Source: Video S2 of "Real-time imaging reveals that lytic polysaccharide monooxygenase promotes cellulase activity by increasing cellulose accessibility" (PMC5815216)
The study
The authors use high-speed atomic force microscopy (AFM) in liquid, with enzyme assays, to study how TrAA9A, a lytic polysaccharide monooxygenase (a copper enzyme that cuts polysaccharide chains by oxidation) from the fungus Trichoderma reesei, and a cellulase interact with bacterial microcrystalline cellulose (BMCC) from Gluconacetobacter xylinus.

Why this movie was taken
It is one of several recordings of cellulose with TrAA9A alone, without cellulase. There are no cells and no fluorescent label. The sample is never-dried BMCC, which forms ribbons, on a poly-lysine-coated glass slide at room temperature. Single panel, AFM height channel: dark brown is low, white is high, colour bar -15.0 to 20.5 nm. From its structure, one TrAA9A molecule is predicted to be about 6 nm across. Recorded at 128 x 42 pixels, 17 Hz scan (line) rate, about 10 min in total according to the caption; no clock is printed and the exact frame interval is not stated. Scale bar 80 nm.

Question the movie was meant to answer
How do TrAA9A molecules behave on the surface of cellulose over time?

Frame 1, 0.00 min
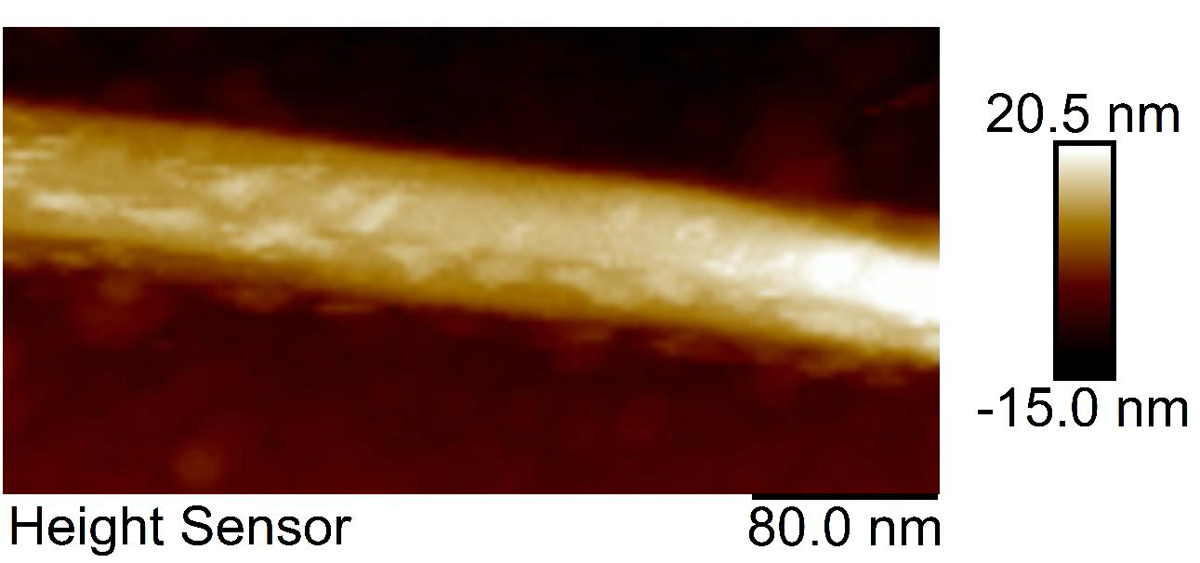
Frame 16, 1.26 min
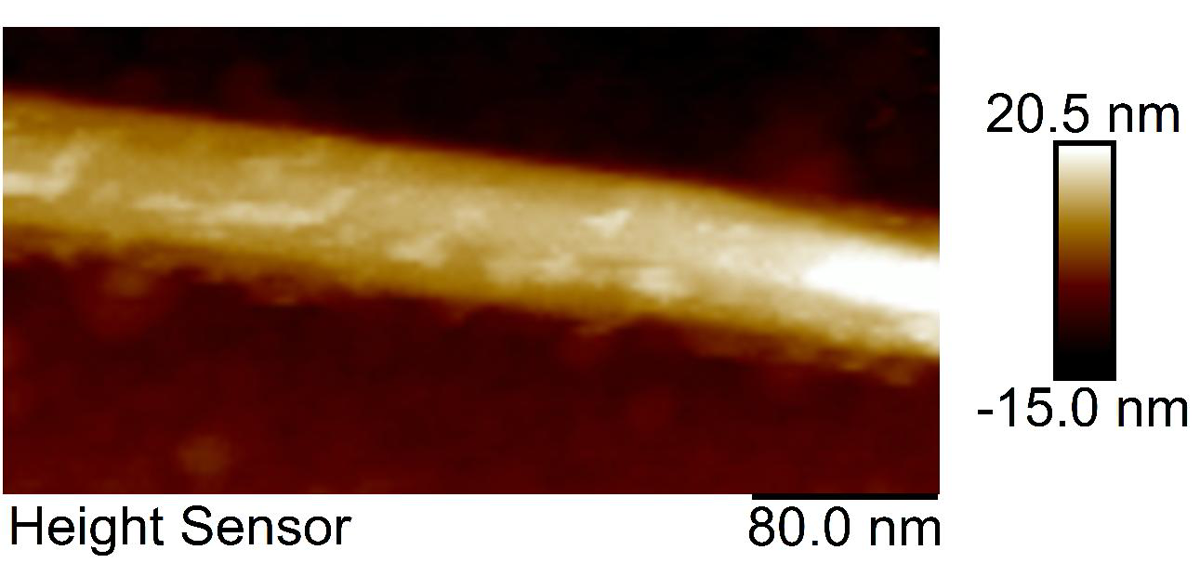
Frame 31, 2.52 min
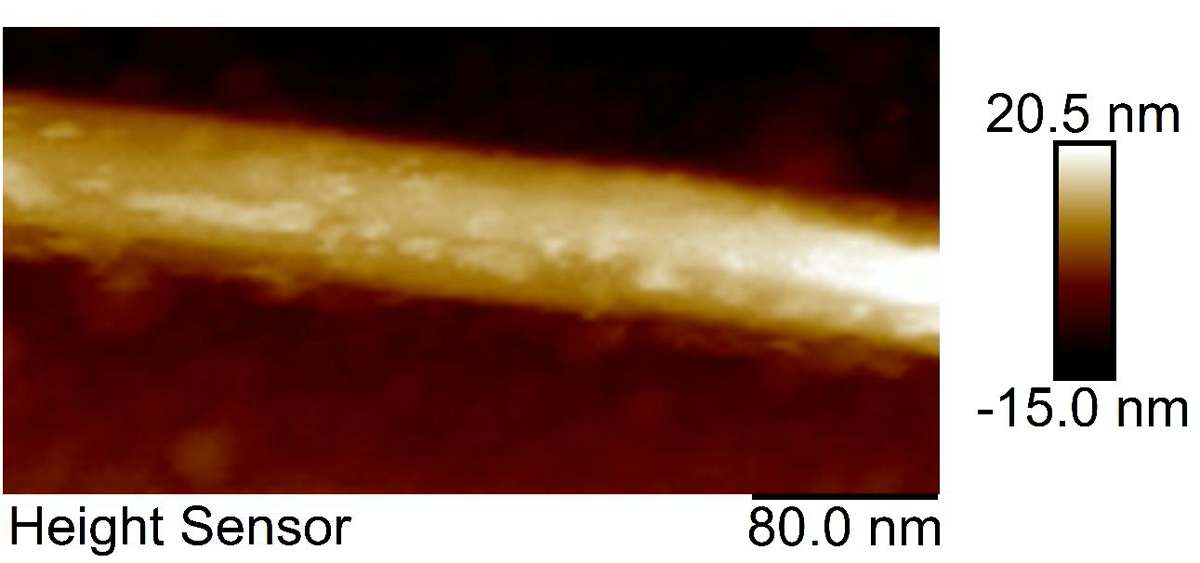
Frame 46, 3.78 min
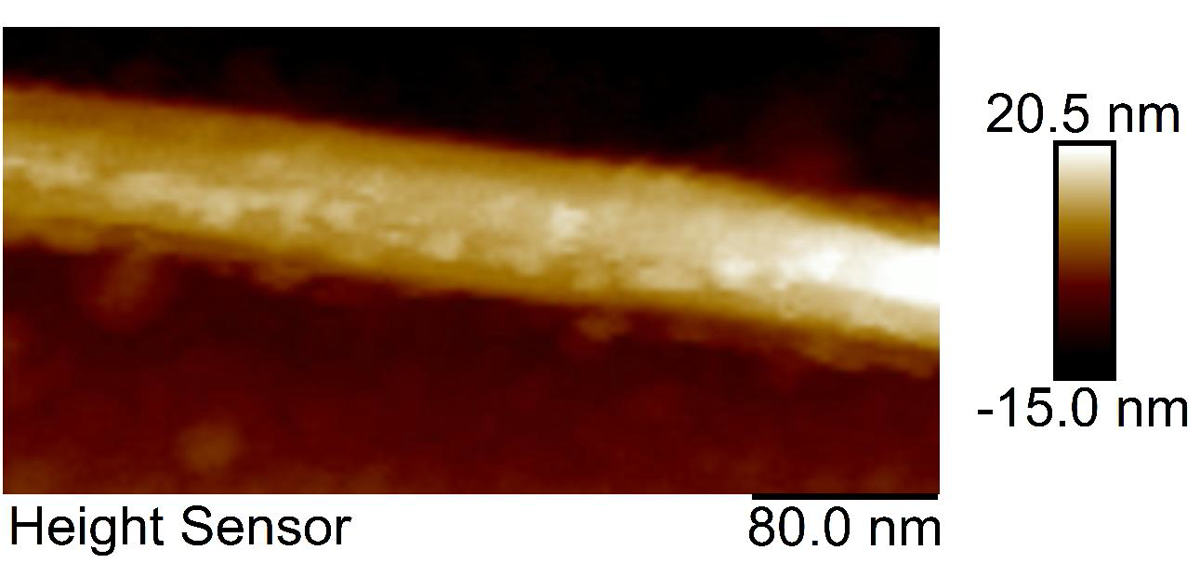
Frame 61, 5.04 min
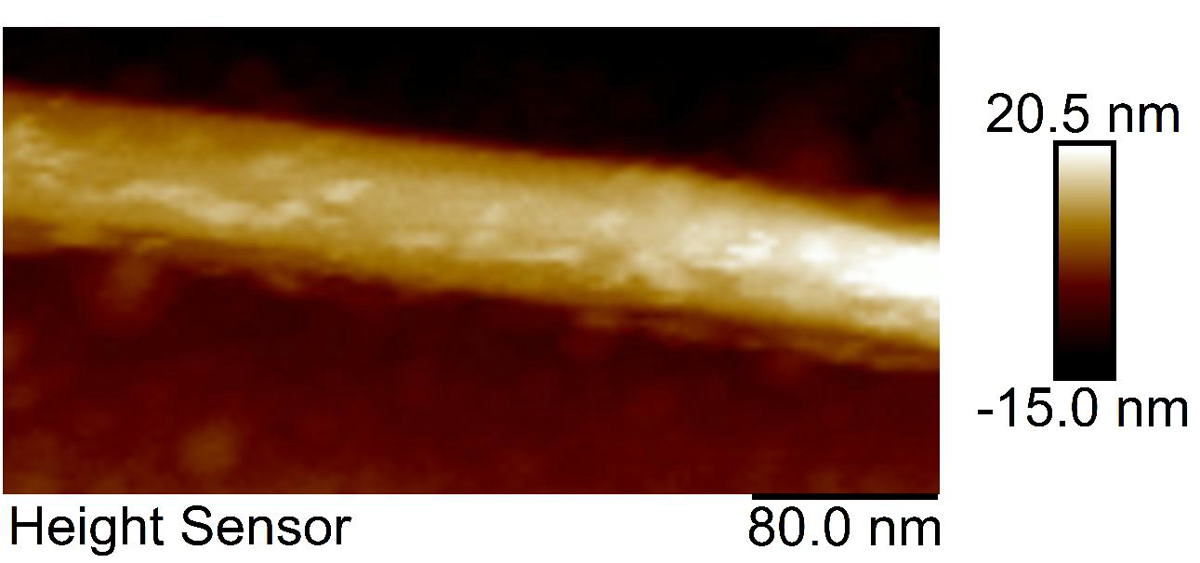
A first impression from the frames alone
A fixed crest line repeatedly gains, loses and regains mobile material. The frames show a row that builds up on the crest to about 2.5-3 nm above its surroundings (notes). It breaks into clumps near 5.71 min, refills by 6.55-6.72 min, breaks up again near 9.24 min and then spreads along the crest once more. The position lasts while the occupants change. Inference: the cellulose itself holds a linear binding trap, such as a microfibril step, a hydrophobic edge, disordered chains or a line of oxidised chain ends. If earlier cuts make the site stickier, this would be a feedback between LPMO action and LPMO binding. Identity is not proven, because there is no bare-ribbon control.

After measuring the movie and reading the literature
Unidentified material thins and refills along a crest
On one cellulose ribbon filmed in a cellulose-cutting enzyme, a fixed clumpy band along the crest thinned and refilled once in ten minutes, but without a bare-ribbon film we cannot say whether this is enzyme, loose cellulose or an effect of the probe.

What is missing comes first. A binding trap needs a bare-ribbon film, proof that the material is enzyme, an inactive-enzyme control and a revisit test that works. The first three do not exist among these movies. The revisit test gave opposite answers with different floors and missed a planted trap, so it decides nothing.

What is seen: on one ribbon in one movie, after colour-to-height conversion and drift and tilt correction, a clumpy band stays 43 nm across the ribbon (SD 1.4 nm) through all thirds of the film. Its height above the upper face falls to 1.4-2.05 nm in frames 57-75 and reaches 2.15-2.9 nm in frames 84-96; slow change beats a shuffle, 0 of 5,000. Pixel by pixel it fluctuates about twice as much as the upper face, including a strip of similar slope.

What went against the claim: of two break-ups, one is confirmed. At 9.24 min the mean is 2.4 nm and the longest run 71 nm. The row never empties. The early build-up is partly a high reference, and a stationary substrate particle is also lowest in frames 61-70, at the dip. In 80 nm averages the crest exceeds its control in 7 of 9 windows, by a small margin at the streak. Odd and even frames differ, more on the crest. Early bright features look like slanted strands rather than separate particles. None of two other movies examined shows a line: S5 lumps do not recur beyond a weak null, and S1 blobs were judged by eye.

Loosely held material, plausibly TrAA9A, is the best single account at about 45%; loose cellulose (32%) and scan effects (20%) remain serious. The authors' statement that particles appear after enzyme is added favours enzyme, but a molecule here is about two pixels. Feedback between cutting and binding has no test.

The paper shows 40 s of this movie in Fig. 2b and says binding is initially random with long pauses; it marks no preferred line. The nearest work, PMC5638905, already shows LPMO preferring particular nanocrystal surfaces with about 1 min residence. Left as new would be a lasting, refilling line on a native ribbon, seen once and unidentified. Fig. 3 and Fig. S2, on another ribbon, were not opened. Imaging one ribbon before enzyme, after it and after washing would settle identity.

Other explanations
(1) Loose cellulose sub-fibrils or surface chains, flexing or moved by the tip; about 32%. FOR: bright features in early straightened frames are slanted bands tens of nm long, unlike separate 6 nm particles; the ridge never vanishes as an average. AGAINST: authors call untreated ribbons relatively smooth, supported only by a low-zoom still, Fig. 4a.
(2) Scan or tip artefact at the shoulder as the main cause; about 20%. FOR: odd/even difference larger on the crest, particle dip in the same frames, fast variance concentrated there, horizontal streaks. AGAINST: acf 0.41 at 5 and 0.35 at 8 frames; similarly sloped upper flank is quieter.
(3) Feedback from earlier LPMO cuts making the line stickier; about 3%. Nothing here tests it.

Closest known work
Nearest, PMC5638905 (opened at passages): real-time AFM of NcLPMO9F/9C on cellulose nanocrystals; strong preference for the likely hydrophobic side walls used by CBH I; immobile while bound; residence about 1 min. Same: LPMO prefers certain cellulose surfaces and turns over there. Left as new, if the material is enzyme: a persistent line on a native ribbon that partly empties and refills, seen once. PMC9442579 (opened at passages): transient clusters of 3-4 endo/exocellulases at microfibril defects; different enzymes, with degradation. PMC4828794 (opened at passages): CBH I jams at cracks that later clear. PMC4276861 (opened at passages): LPMO oxidises crystalline surface and thins fibrils; no binding line in those passages. PMC12699106 (opened, search words returned one background passage): single-molecule LPMO binding by fluorescence. PMC5798298 (abstract only): copper reduction raises LPMO affinity for cellulose.

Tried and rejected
Revisit test (block shifts along the ribbon), all results. Crest band, median floor: half-to-half r = -0.11 and 0.06, p = 0.94 and 0.50; s < 260 only: p = 0.76 and 0.82; unevenness p = 0.20, 0.03, 0.09, 0.42. Crest, 10th-percentile floor: r = 0.53 and 0.51, p = 0.01 and 0.002; unevenness 0 of 500 nulls. Upper-face control: half-to-half p = 0.09-0.36, but unevenness p = 0.014 to 0 of 500, so unevenness is not special to the crest. A planted trap filled 40% of the time was not detected (p = 0.095, 0.31), and the trap-free simulation gave r = 0.29 with the percentile floor. The test decides nothing, and S5 shares its weakness.
Mass balance: crest against neighbouring patches r = -0.28 to 0.19, but the plane fit forces the total towards zero, so adsorption and redistribution cannot be separated.
Continuous 80 nm row: longest run above 2.5 nm is 20-77 nm, 22-40 nm in frames 1-14; a clumpy band, not a steady row.
Pixel skew, crest -0.70 and upper face +2.23: the crest value mixes fixed relief with change over time, so it does not show mostly-full occupancy.

